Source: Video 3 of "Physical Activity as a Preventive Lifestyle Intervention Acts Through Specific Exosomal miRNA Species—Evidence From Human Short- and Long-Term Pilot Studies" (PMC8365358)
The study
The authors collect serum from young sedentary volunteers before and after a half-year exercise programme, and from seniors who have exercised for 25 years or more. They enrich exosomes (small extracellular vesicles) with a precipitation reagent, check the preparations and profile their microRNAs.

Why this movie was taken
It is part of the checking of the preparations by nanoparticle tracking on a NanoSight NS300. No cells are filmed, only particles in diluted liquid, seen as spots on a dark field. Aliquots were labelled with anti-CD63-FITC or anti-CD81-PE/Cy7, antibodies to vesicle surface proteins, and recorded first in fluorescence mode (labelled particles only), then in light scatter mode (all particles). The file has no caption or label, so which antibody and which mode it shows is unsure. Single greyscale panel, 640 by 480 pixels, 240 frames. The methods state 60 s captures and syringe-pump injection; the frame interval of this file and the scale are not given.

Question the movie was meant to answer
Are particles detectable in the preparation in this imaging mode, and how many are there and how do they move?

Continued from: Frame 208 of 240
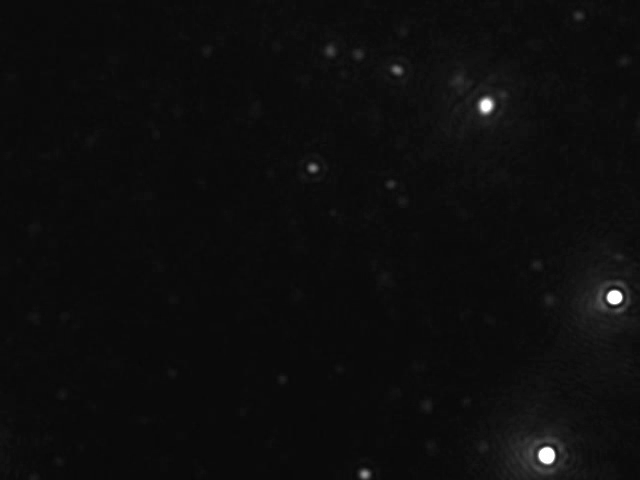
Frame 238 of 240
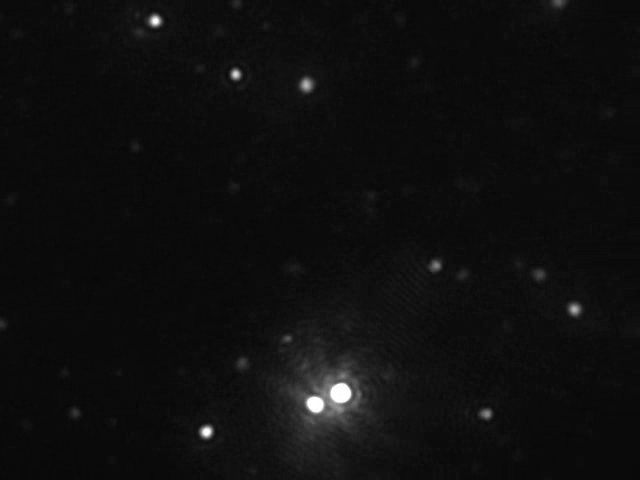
The two strong scatterers approach because the larger-looking one travels farther than the shared current would take it, about a third of the field, while its neighbour travels about a quarter. Their spacing closes from about 15% to 4% of the field width. Brownian motion added to the drift can produce such a difference, so no difference in flow is needed. They still have distinct cores, so this is an encounter, not evidence of binding. Fringes lie across the line joining them, turn with it and broaden as they approach, as two coherent scatterers would produce. That further supports light scatter mode.

The neighbour is probably the compact scatterer that had faded to a faint spot by the last frame and saturates again within about five. Meanwhile the third large scatterer flickers repeatedly between a saturated core and a faint spot, flaring with fringes shortly before the end and dimming again, and a compact particle downstream flashes, dims and saturates again. Orientation, depth or interference could cause each change.

Near the recording's end, particles are plainly detectable and trackable, but instantaneous counts remain unreliable. The motion includes Brownian jitter, while scatter cannot show which particles are exosomes.

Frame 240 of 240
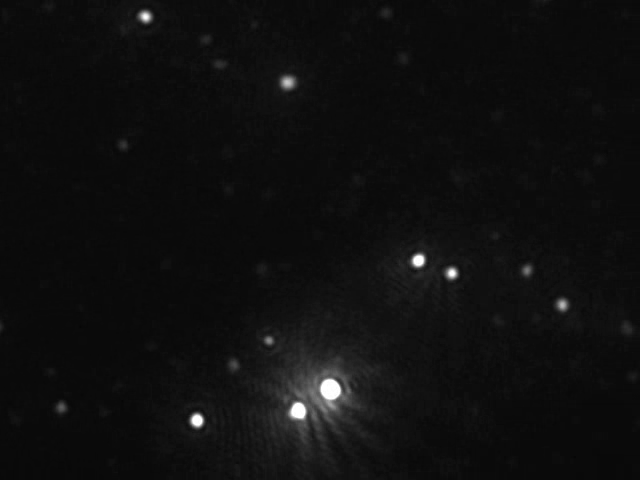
The two strong scatterers draw apart again, their spacing growing from about 4% to 6% of the field width, so their close approach was a passing encounter rather than binding. The smaller-looking one, ahead in the flow, now travels farther and drifts sideways against most other particles. Brownian steps can reverse relative motion this quickly, whereas a lasting difference in flow speed would not.

Most clear particles still advance about 1.5–3% downstream. Two adjacent mid-field particles brighten to saturation; one is the third large scatterer, recovering from the dimming of two frames ago. Another near the side edge is lost within a frame and another downstream fades. Turning, depth or interference could cause this; no laser-wide change would.

The recording ends with the preparation shown to hold readily detectable particles that move by Brownian motion on flow. Their concentration and sizes need averaging over many tracks and the dilution and scale. The coherent fringes favour light scatter, so exosome identity and CD63 or CD81 remain untested here.

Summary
The preparation is a dilute suspension of serum particles, probably exosomes mixed with lipoproteins and aggregates, since precipitation does not select vesicles alone. Water molecules jostle each particle while a current, probably from the syringe pump, carries all of them. The frame interval is unknown, so frames stand in for times.

At frame 1 roughly 25–30 particles are visible, a few of them saturated. The shared drift is steady throughout, about 0.9% of the field width per frame, or 28% per 30 frames, so the field turns over in a little more than 100 frames. From about frame 103 to 137 one scatterer, probably a large, irregular aggregate, repeatedly flares and collapses, sometimes within one frame, as turning in the beam could produce. By frame 167 the current has removed it, leaving a dimmer, more even population. Strong scatterers enter again from frame 183, and two approach by 238, then separate by 240. The film shows no lasting binding, and no loss that requires dissolution.

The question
The movie answers it partly. Particles are clearly detectable from frame 1 to frame 240. They move by drift plus independent jitter, shown by unequal steps, some briefly upstream, at frames 123, 134 and 168. After the drift is removed, mean-square displacement grows roughly in proportion to elapsed frames, and drift is the same across the field and for faint and bright particles. Brownian motion therefore explains most of the unequal travel without depth-dependent flow. The faintest tracked particles spread about twice as fast as the brightest, which fits smaller size, although linking errors may inflate this.

Number is only roughly answered. About 20–30 particles are discernible at frames 1, 61 and 91, but glare hides some at frames 103–137, others flicker, and brightening frame 168 reveals many fainter candidates. Concentration needs the dilution and imaged volume; absolute size needs the frame interval, scale and averaged tracks. Fringes between particles (frames 31, 126, 240) favour light scatter, without proving it; in fluorescence mode a long-pass filter normally blocks the laser light [PMC11477862]. The label stays unresolved for another reason: the paper's Video 1 is frame-for-frame identical to this file, so the two cannot show different antibodies or modes. The frames cannot show which particles are exosomes or carry CD63 or CD81.

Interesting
1. A few strong scatterers dominate the light (frames 103–137, 183–240). The dominant one is probably truly large: its random steps have about a third of the variance of other saturated particles and about a sixth of faint ones. The late scatterers jitter like other bright particles, so they need not be as large. Such objects could be co-precipitated protein or lipoprotein aggregates. In other work, serum precipitation carries over protein and a little free microRNA [PMC7457927], which matters for microRNA profiles. I am fairly sure of the dominant one's size, but unsure of its composition. Electron microscopy, size-exclusion chromatography, and microRNA assays with protease and detergent would test this.

2. One particle shows two close cores that lie along the flow, merge, then lie across it (frames 168–175), before a third spot joins and one core fades by 177. Another looks two-cored in frame 178 alone, being round in 177 and 179. These could be tethered vesicles or small aggregates, perhaps formed during precipitation. My confidence is low, and lowest for the second, because interference, chance neighbours or a quick step during the exposure could look alike. Cryo-electron microscopy, comparing precipitated with untreated serum vesicles, would help.

3. Many very faint particles show when frame 168 is brightened. They might include exosome-sized vesicles that a threshold would miss, or lipoproteins; some could be compression noise. My confidence in their identity is low. Apolipoprotein B depletion, detergent lysis and vesicle-free reagent controls, with a membrane dye and CD63 or CD81 labelling, could separate these.

